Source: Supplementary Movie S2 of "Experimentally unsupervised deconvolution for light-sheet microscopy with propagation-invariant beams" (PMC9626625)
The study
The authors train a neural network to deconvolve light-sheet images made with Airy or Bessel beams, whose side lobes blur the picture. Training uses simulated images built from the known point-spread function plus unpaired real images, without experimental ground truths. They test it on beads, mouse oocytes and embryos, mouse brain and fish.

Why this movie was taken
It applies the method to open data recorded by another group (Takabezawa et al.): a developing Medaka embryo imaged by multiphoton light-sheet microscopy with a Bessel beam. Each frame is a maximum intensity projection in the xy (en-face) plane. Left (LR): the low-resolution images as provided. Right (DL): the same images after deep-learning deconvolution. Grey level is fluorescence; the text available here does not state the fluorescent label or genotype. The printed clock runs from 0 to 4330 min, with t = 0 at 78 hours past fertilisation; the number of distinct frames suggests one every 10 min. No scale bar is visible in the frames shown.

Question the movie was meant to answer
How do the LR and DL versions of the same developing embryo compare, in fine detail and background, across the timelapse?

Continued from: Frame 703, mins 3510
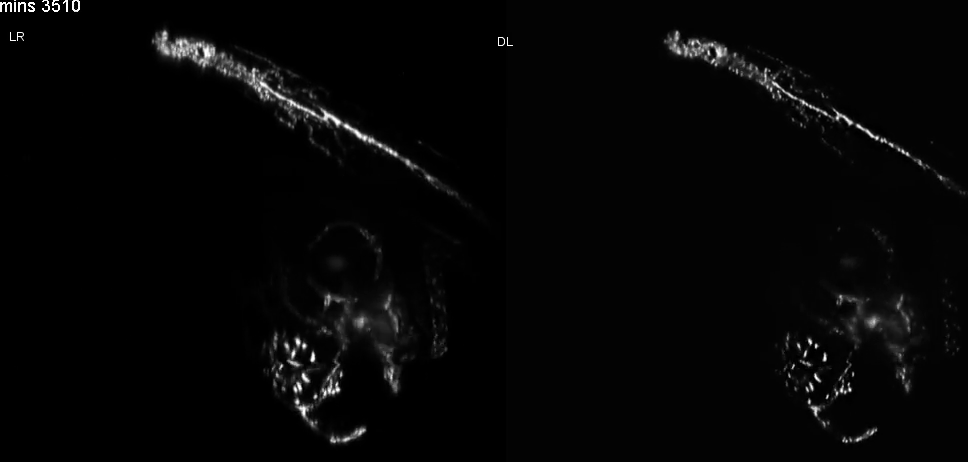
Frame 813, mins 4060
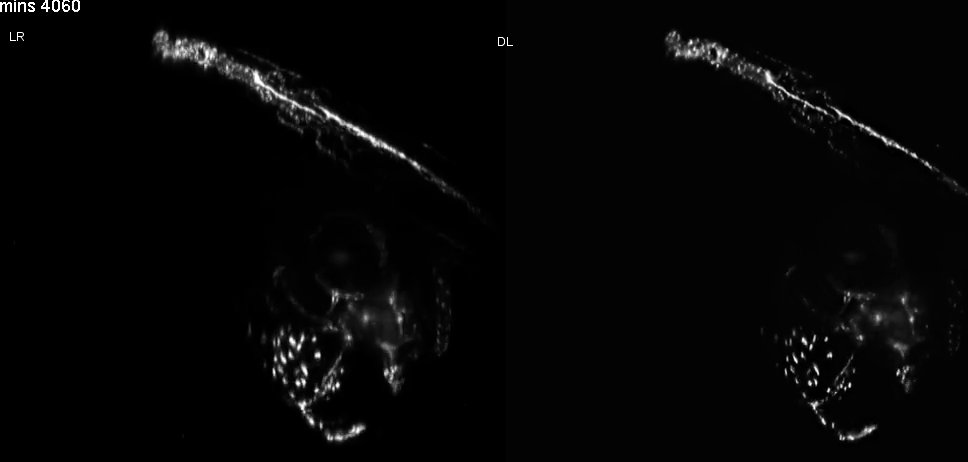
The tail's longitudinal vessel is consolidating. Its tailward end keeps brightening until about 3750 min, when it forms a sharp hook beside the tail-tip cluster, and then holds steady, while the neighbouring side branches and loops keep their layout. Endothelial cells are probably thickening or accumulating where the line reaches its end. Because the side projection places this line at the body surface, apart from the deep axial vessels, the hook is more likely the hind end of the probable dorsal lymphatic than a turn between aorta and vein.

The elongated cells beyond the eye change slowly from a crowded to a looser pattern. Each sample closely resembles the one ten minutes earlier, but the pattern differs clearly after five hours. A beating organ would scramble or streak at every sample, so slow migration or shape change within a sheet fits better; small head tilts also contribute. Their strand and stalk stay in place. The mass's core flickers irregularly without a lasting trend.

By 4060 min the eye ring dims as part of the wider arc brightens, favouring a small tilt over vessel loss. DL separates the cells clearly but nearly erases the ring.

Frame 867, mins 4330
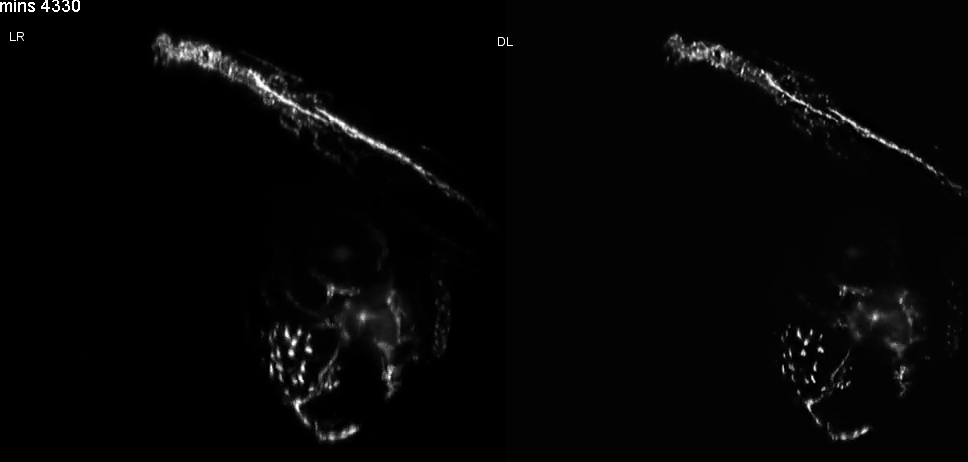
The embryo ends the movie, about 150 hours past fertilisation, with its vessels stable while its head shifts slightly between poses. The wider arc around the eye gains a bright segment at 4150, 4240 and 4280 min but lacks it at 4200 and 4330 min. The eye ring also recovers by 4150 min and fades again by 4330 min, so its earlier dimming was not vessel loss.

The mass's core varies on its own: it is bright at 4150 min with the arc segment present, and bright again at 4200 and 4330 min with it missing. Head tilt alone therefore explains the flicker poorly; a heartbeat caught at different phases remains possible but unproven. The elongated cells keep much the same arrangement over these four and a half hours.

In the tail, the longitudinal line, its bright hook, and the side branches and loops all keep their layout and brightness, consistent with a completed dorsal lymphatic. Much of this line is near the display's maximum, so a further rise would not show. DL still separates the elongated cells best, while largely losing the eye's faint vessels.

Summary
The embryo carries labelled vessels along the body and wide channels over the yolk. The label is probably FLT4-EGFP, which the source group used to follow lymphatic development at this age (PMC8137944). The clearest growth is in the tail. Two strands beside the trunk lengthen, condense into one line by about 1600 min and advance tailward past successive intersegmental branches, about two branch spacings between 1490 and 2130 min. The line reaches close to the tail-tip cluster by 2960 min, then brightens and holds steady from about 3750 min; it is probably the dorsal lymphatic. On the yolk, projections on one side branch disappear within about four hours and one thin link is nearly lost by 550 min. Most other apparent fusion, splitting and loss there reflects turning. From 2250 to about 2600 min the embryo repeatedly swings between postures, head and tail together, exposing a probable eye, elongated cells and an unidentified bright mass. Afterwards head vessels mostly keep their layout to 4330 min.

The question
The movie answers this partly. DL separates bright cells better: at 0 and 1490 min the spots in the yolk vessel walls are crisper, and at 2430 and 4330 min the elongated cells stand apart clearly. It removes haze around structures, keeping about 80 to 90% of the brightest signal but only about half of the dim signal at 0 min and about 40% at 4330 min. The empty field is not darker; in this rendering it is a slightly lighter, uniform grey. The embryo's large movements and the tail line's advance appear in both versions. The cost is faint anatomy. DL thins dim vessel walls, breaks continuous tubes into dots and nearly loses the eye's weak rings at 4330 min. It also keeps acquisition faults, such as the straight cut at 2270 min. Without an independent sharp reference, the movie cannot show whether the finer detail is accurate or the lost signal was only blur.

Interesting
First, the tail's line advances at roughly one segment per five hours, in both projections, past fixed branches. Migrating lymphatic endothelial cells are the likely cause, as the source group reports. Confidence in the advance is high, in its identity moderate to high. A second lymphatic marker with blood-vessel dye filling, and tracked nuclei, would separate migration from division.

Second, a yolk link thins to a thread and nearly disappears in about nine hours, leaving an isolated cell body, while nearby projections retract. Flow-driven pruning is plausible. I am moderately sure of the loss, less sure why. Imaging with and without blood flow would test this.

Third, the elongated cells beyond the eye rearrange slowly over hours between 2960 and 4060 min, while successive samples look alike. This argues against a beating organ. They lie on a dome's surface and may resemble zebrafish brain-surface lymphatic endothelial cells (PMC8067019). Confidence in that identity is low. A brain-surface or meningeal marker and volumetric cell tracking would test it.

